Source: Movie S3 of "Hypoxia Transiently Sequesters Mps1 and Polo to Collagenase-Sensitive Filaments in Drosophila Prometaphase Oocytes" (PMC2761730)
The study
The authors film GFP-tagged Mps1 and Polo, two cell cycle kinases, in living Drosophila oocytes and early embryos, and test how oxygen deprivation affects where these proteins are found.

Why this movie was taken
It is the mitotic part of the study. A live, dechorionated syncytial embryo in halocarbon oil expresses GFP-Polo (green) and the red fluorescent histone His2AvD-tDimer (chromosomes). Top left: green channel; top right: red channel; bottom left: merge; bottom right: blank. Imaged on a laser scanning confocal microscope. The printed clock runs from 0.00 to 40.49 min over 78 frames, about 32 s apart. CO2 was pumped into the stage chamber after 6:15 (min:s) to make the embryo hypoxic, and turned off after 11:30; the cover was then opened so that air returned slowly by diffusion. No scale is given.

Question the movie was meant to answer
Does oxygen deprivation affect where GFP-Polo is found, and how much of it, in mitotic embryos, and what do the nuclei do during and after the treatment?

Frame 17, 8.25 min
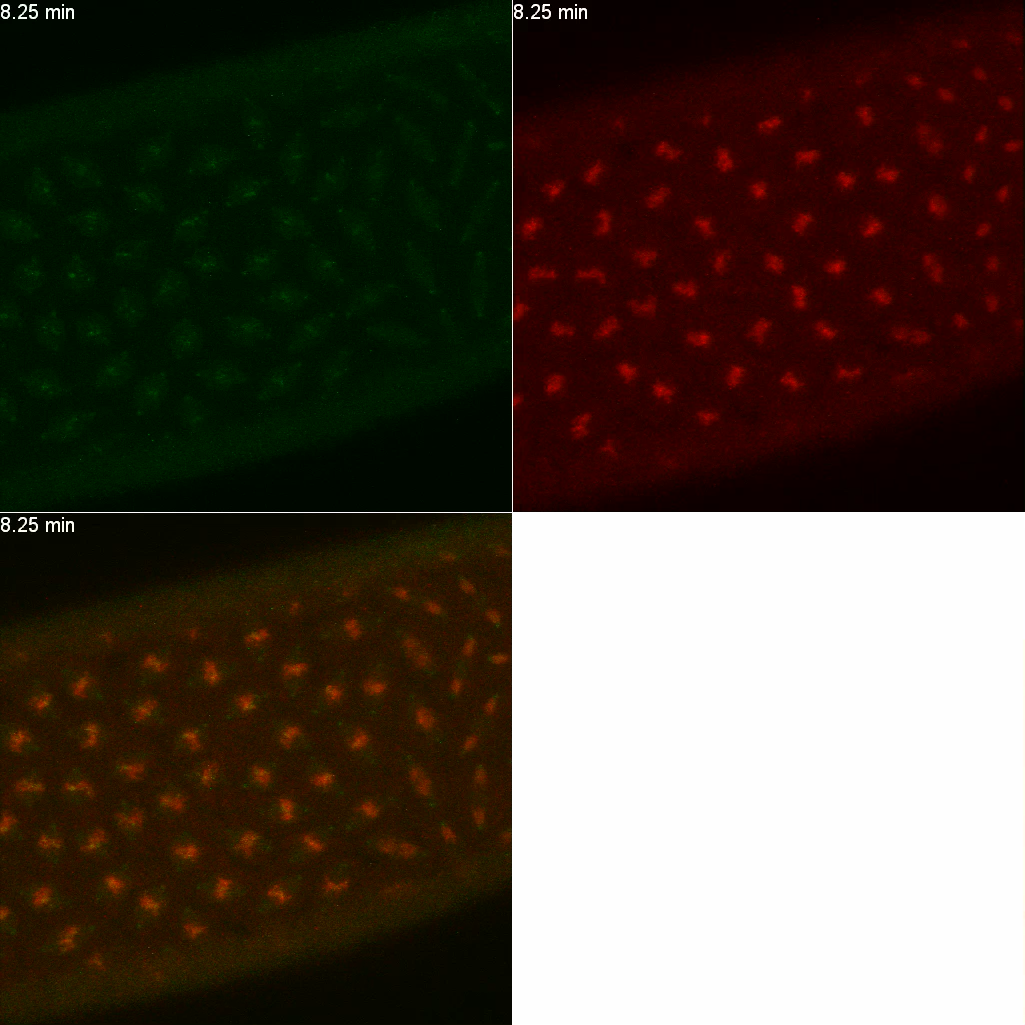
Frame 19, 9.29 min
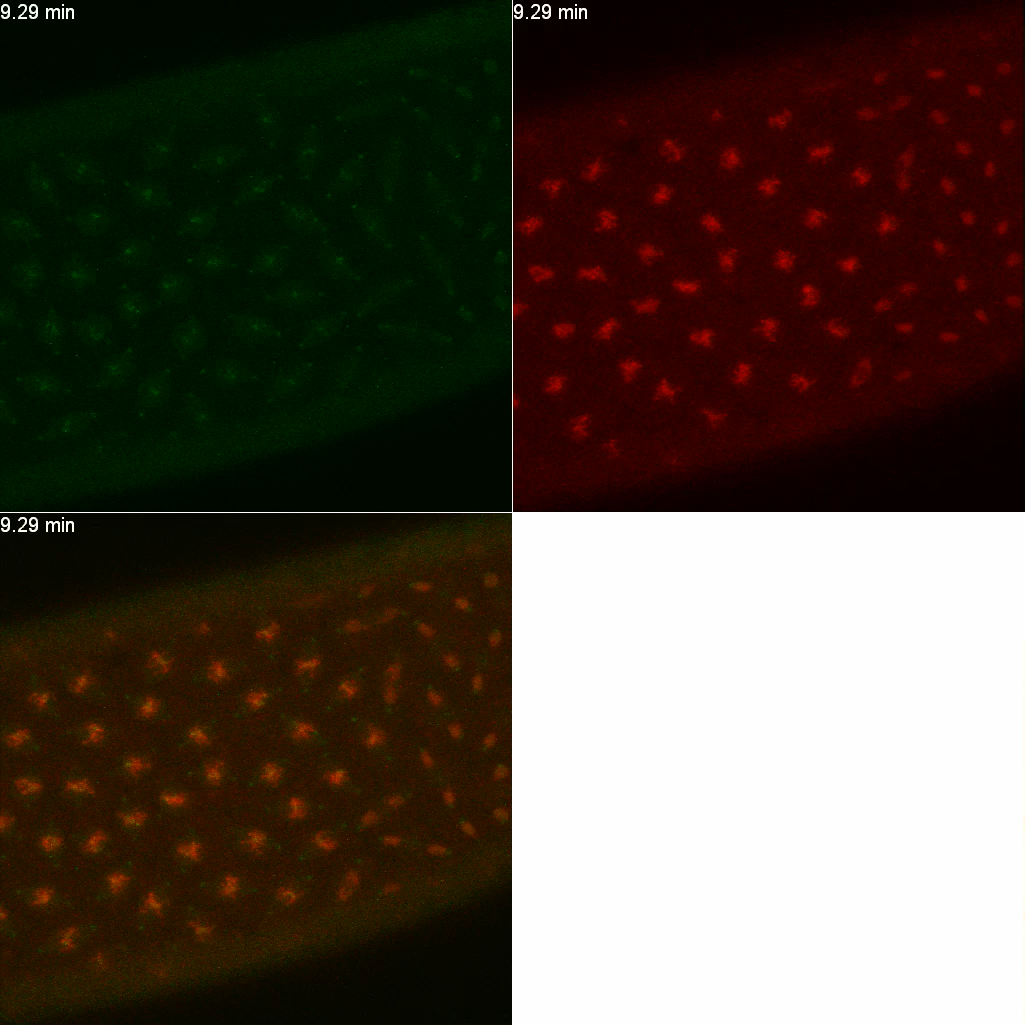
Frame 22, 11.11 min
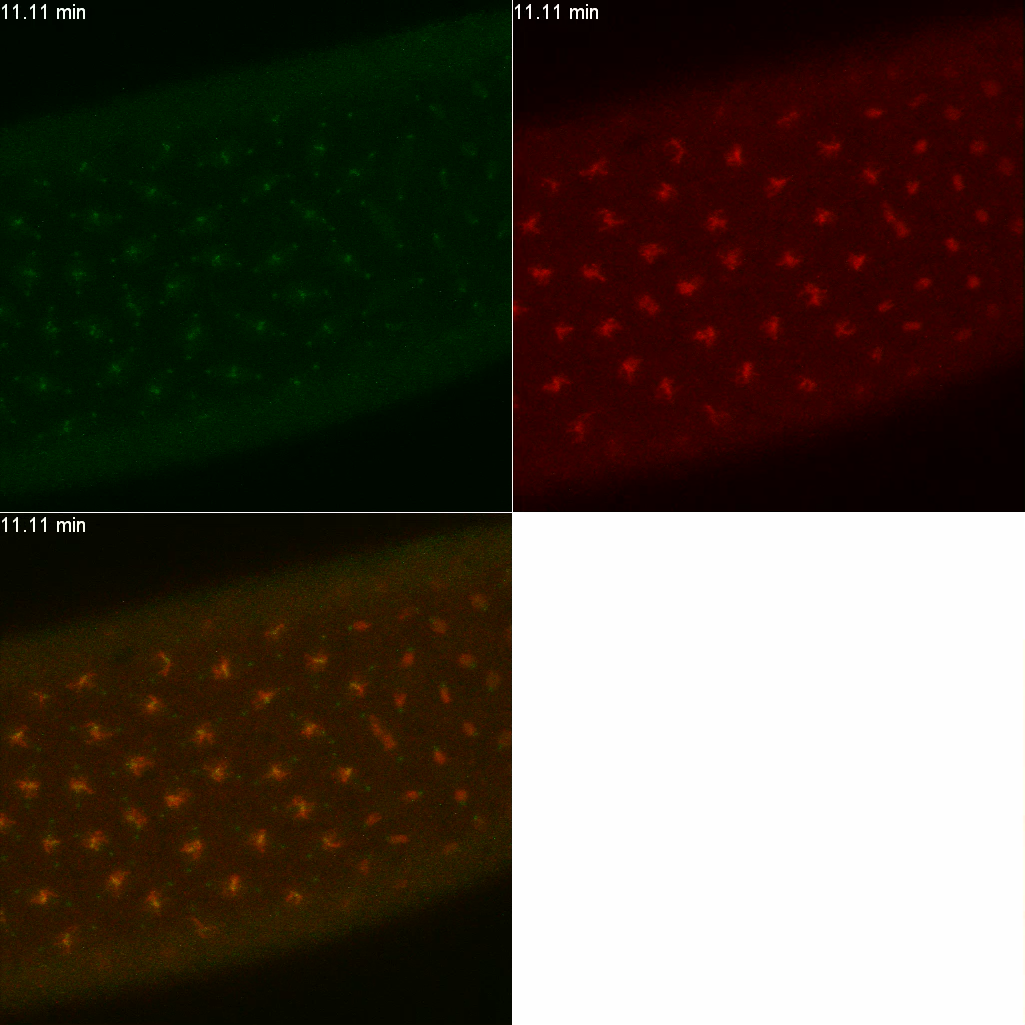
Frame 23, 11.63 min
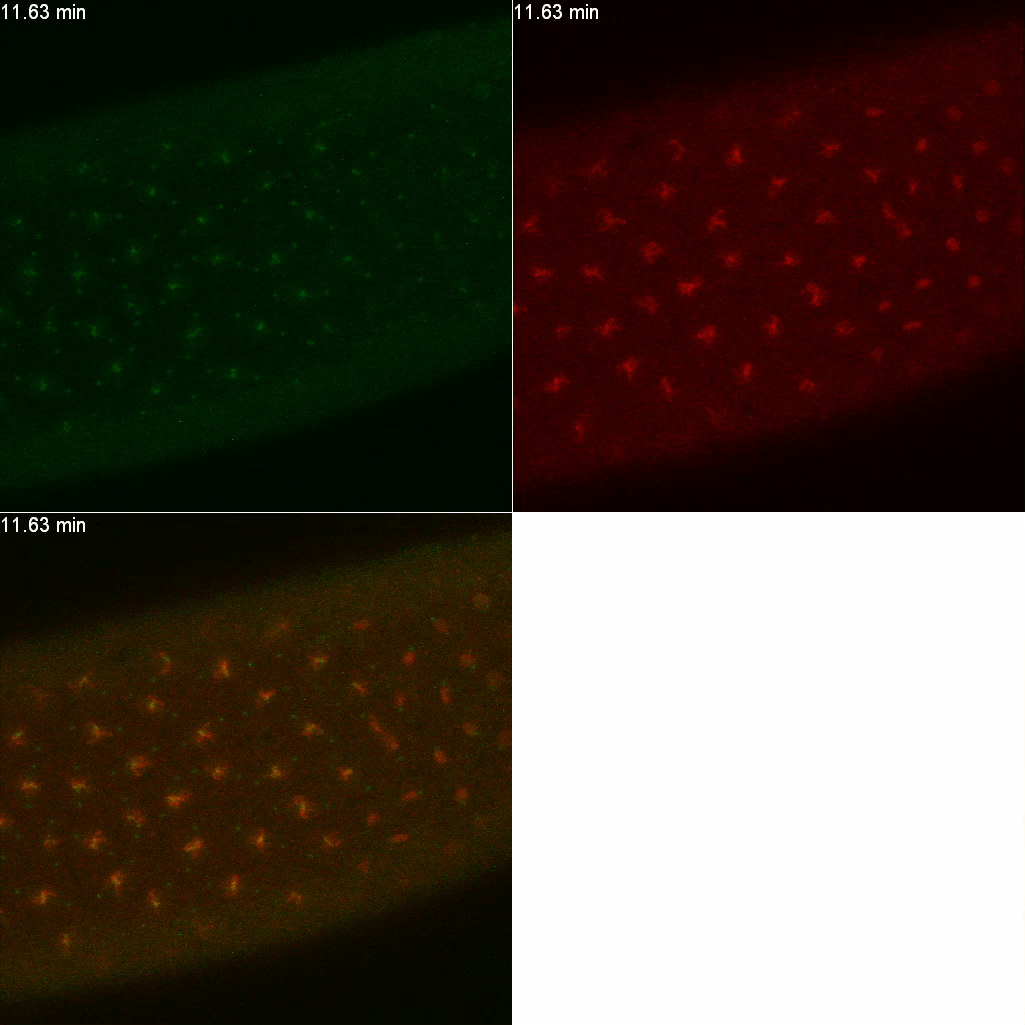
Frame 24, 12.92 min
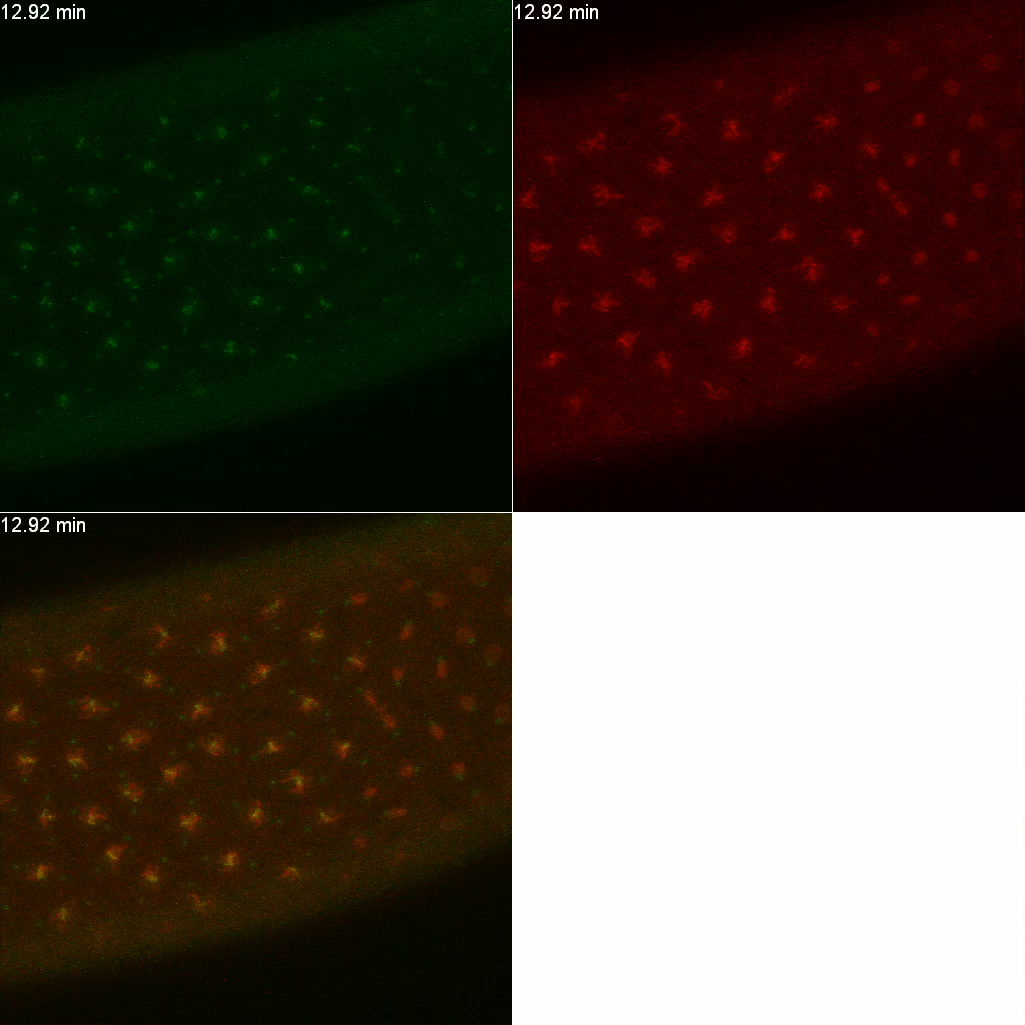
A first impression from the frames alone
Hypoxic Polo enrichment on chromosomes depends on mitotic stage: arrested pre-anaphase nuclei gain it, and neighbours caught in anaphase do not. Seen: while star-shaped, undivided chromosome masses gain GFP-Polo spots (strongest about 12.9 to 14.5 min), the stretched two-lobed nucleus and the small daughters next to them remain mainly His2AvD signal, with little Polo over the chromatin. They share cytoplasm and oxygen supply. Inference: the enrichment is not a general stickiness of Polo to chromatin or a general effect of low oxygen or low pH. It probably needs a pre-anaphase state (kinetochore docking sites made by Cdk1 or checkpoint kinases). The front acts as an internal control for the movie's main result.

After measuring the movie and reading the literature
Starved of oxygen, only unsplit chromosomes gain Polo
In one fly embryo starved of oxygen, 27 of 28 chromosome sets that had not yet split gained the kinase Polo, while none of 12 daughter sets beside them did, and those daughters also skipped the burst of Polo that daughters normally show.

The gas reached this embryo while a division wave was crossing the field, so undivided nuclei and newly split daughters shared one cytoplasm. The cause could not be tested: there is no kinetochore marker, z-stack, mutant, oxygen or pH reading, or second embryo, and the other two movies are oocytes. What follows is one embryo and one front.

The observation holds. From frame 18 to 26, Polo over the chromosomes rose in 27 of 28 undivided nuclei and in 0 of 12 daughters. At frame 24 the groups read 18.4 and 4.5 grey levels with no overlap, and the two lobes of the half-split nucleus read 5.2 and 6.9. The groups stay apart among nuclei beside the front and at matched histone brightness and sharpness, and daughters still show centrosomal Polo. Focus is thus an unlikely cause. Position and stage are confounded along the front, although enriched nuclei lie 38-56 px from unenriched ones.

Several measurements limit this. Undivided nuclei were already brighter at frame 18 (14.2 versus 7.5). The groups overlap at frames 23 and 30 and are barely apart at frames 28-29. Daughters gain a little after frame 30. The peak comes after gas-off, beyond a stage jump and time gap. The half-split nucleus was not clearly enriched before it split.

The lack of gain in daughters is largely expected. Polo over chromosomes also falls in anaphase of the recovery mitosis, and checkpoint recruitment elsewhere needs Cdk1 and ends at exit. The contrast does argue, in this embryo, that low oxygen or acid does not simply make Polo stick to chromatin. The docking-site idea remains inference.

One less expected feature survives a count. Daughters normally show a short Polo burst: 31 of 40, 30 of 35 and 40 of 52 exceeded 10 grey levels in the other three mitoses. In the hypoxic mitosis 0 of 12 daughters and 0 of 2 lobes did. Normal daughters drop to 4-7 within about four minutes, so only the missing burst is unusual, not the later low level. A general pause after anaphase is the simplest cause; the single sister pair I measured stayed 42-43 px apart over frames 22-28.

The source paper describes the metaphase gain and shows only undivided nuclei in Figure 5B; Figure S1 concerns oocytes. The nearest outside work says anoxic worm and fly cells do not arrest in anaphase. The earlier Mps1 hypoxia paper was not available. I score this as a new case of a known kind.

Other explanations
1. Ordinary anaphase loss explains the daughters' lack of gain (0.6, compatible with the main reading). For: in recovery mitosis brightest pixels fall from 17.0 (frame 40) to 11.4 (frame 43) without added CO2. Against as a full account: the normal refill is missing in 12 of 12 daughters.
2. Focus or depth at the curved right end (0.05). For: red dims there later, and separation narrows at frames 28-30. Against: brightness-matched, sharpness-matched and near-front comparisons separate; centrosomes visible.
3. Gradient of oxygen or timing across the field (0.1). For: stage and position are confounded along one front, and undivided nuclei were already higher at frame 18. Against: undivided nuclei 38-56 px from divided ones read 13.6-20.0 versus 3.1-6.9.
4. Bleaching, scaling, saturation (0.02). Green maxima at most 115, steady background; one class rises as the other falls.
5. Half the centromeres per daughter (0.05 as full cause). Would give about twofold; observed about fourfold at frame 24, and normoxic daughters reach medians of 12.7-18.6.
6. CO2 acidity rather than low oxygen (cannot be separated here). The paper's N2 and azide controls are for oocyte filaments.
7. General slowing: daughters stop before the telophase step, so the missing refill is a pause and not Polo-specific (0.6 as cause of the missing refill). For: one pair's separation stays fixed. Untested otherwise.

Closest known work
Nearest: PMC2761730 (source, opened): same movie, same metaphase enrichment; lacks the comparison with divided neighbours.
PMC1343549 (opened): C. elegans anoxia; states that worm and fly blastomeres under anoxia do not arrest in anaphase, and that SAN-1 at kinetochores changes. Same stage-limited arrest; no Polo.
PMC1894651 (opened): normal S2 cells; Polo::GFP at kinetochores before and in early anaphase, midzone from about 2.5 min after anaphase onset. No hypoxia. Its persistence in early anaphase means loss at anaphase is not total in every cell type.
PMC3969274 (opened): mouse; checkpoint needs Cdk1, and Bub1 returns to separated sisters if Cdk1 stays high (data not shown there). General rule only.
PMC6446832 (opened): human; CDK1-cyclin B permits MPS1 at kinetochores, ended by PP2A-B55. General rule only.
PMC4773433, PMC5562746, PMC4918322, PMC13161223: abstracts only; Plk1 docking through Bub1, CENP-U or RSF1.
Not read: the source's reference 21 on Mps1 in hypoxic embryos, not found in my searches; it may hold a similar stage remark.
Left as new: the side-by-side contrast within one embryo, and the missing Polo refill in 12 of 12 daughters.

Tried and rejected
Polo/His2Av ratio as main measure: red falls 67.6 to 42 in undivided nuclei over frames 19-29. Peak in an 11 px disc for daughters: picks up centrosomes. My first draft's use of the half-split nucleus as direct proof of loss on splitting: dropped, since it was one event and not clearly enriched before. First draft's far-right daughters as proof of lost refill: weakened, since 6 were seen at frame 18 (9.9-14.3) but only 1 could be followed past frame 21 as it fell to about 4, close to the normal decline. Late gains after frame 30 were not scored because the red is dim.

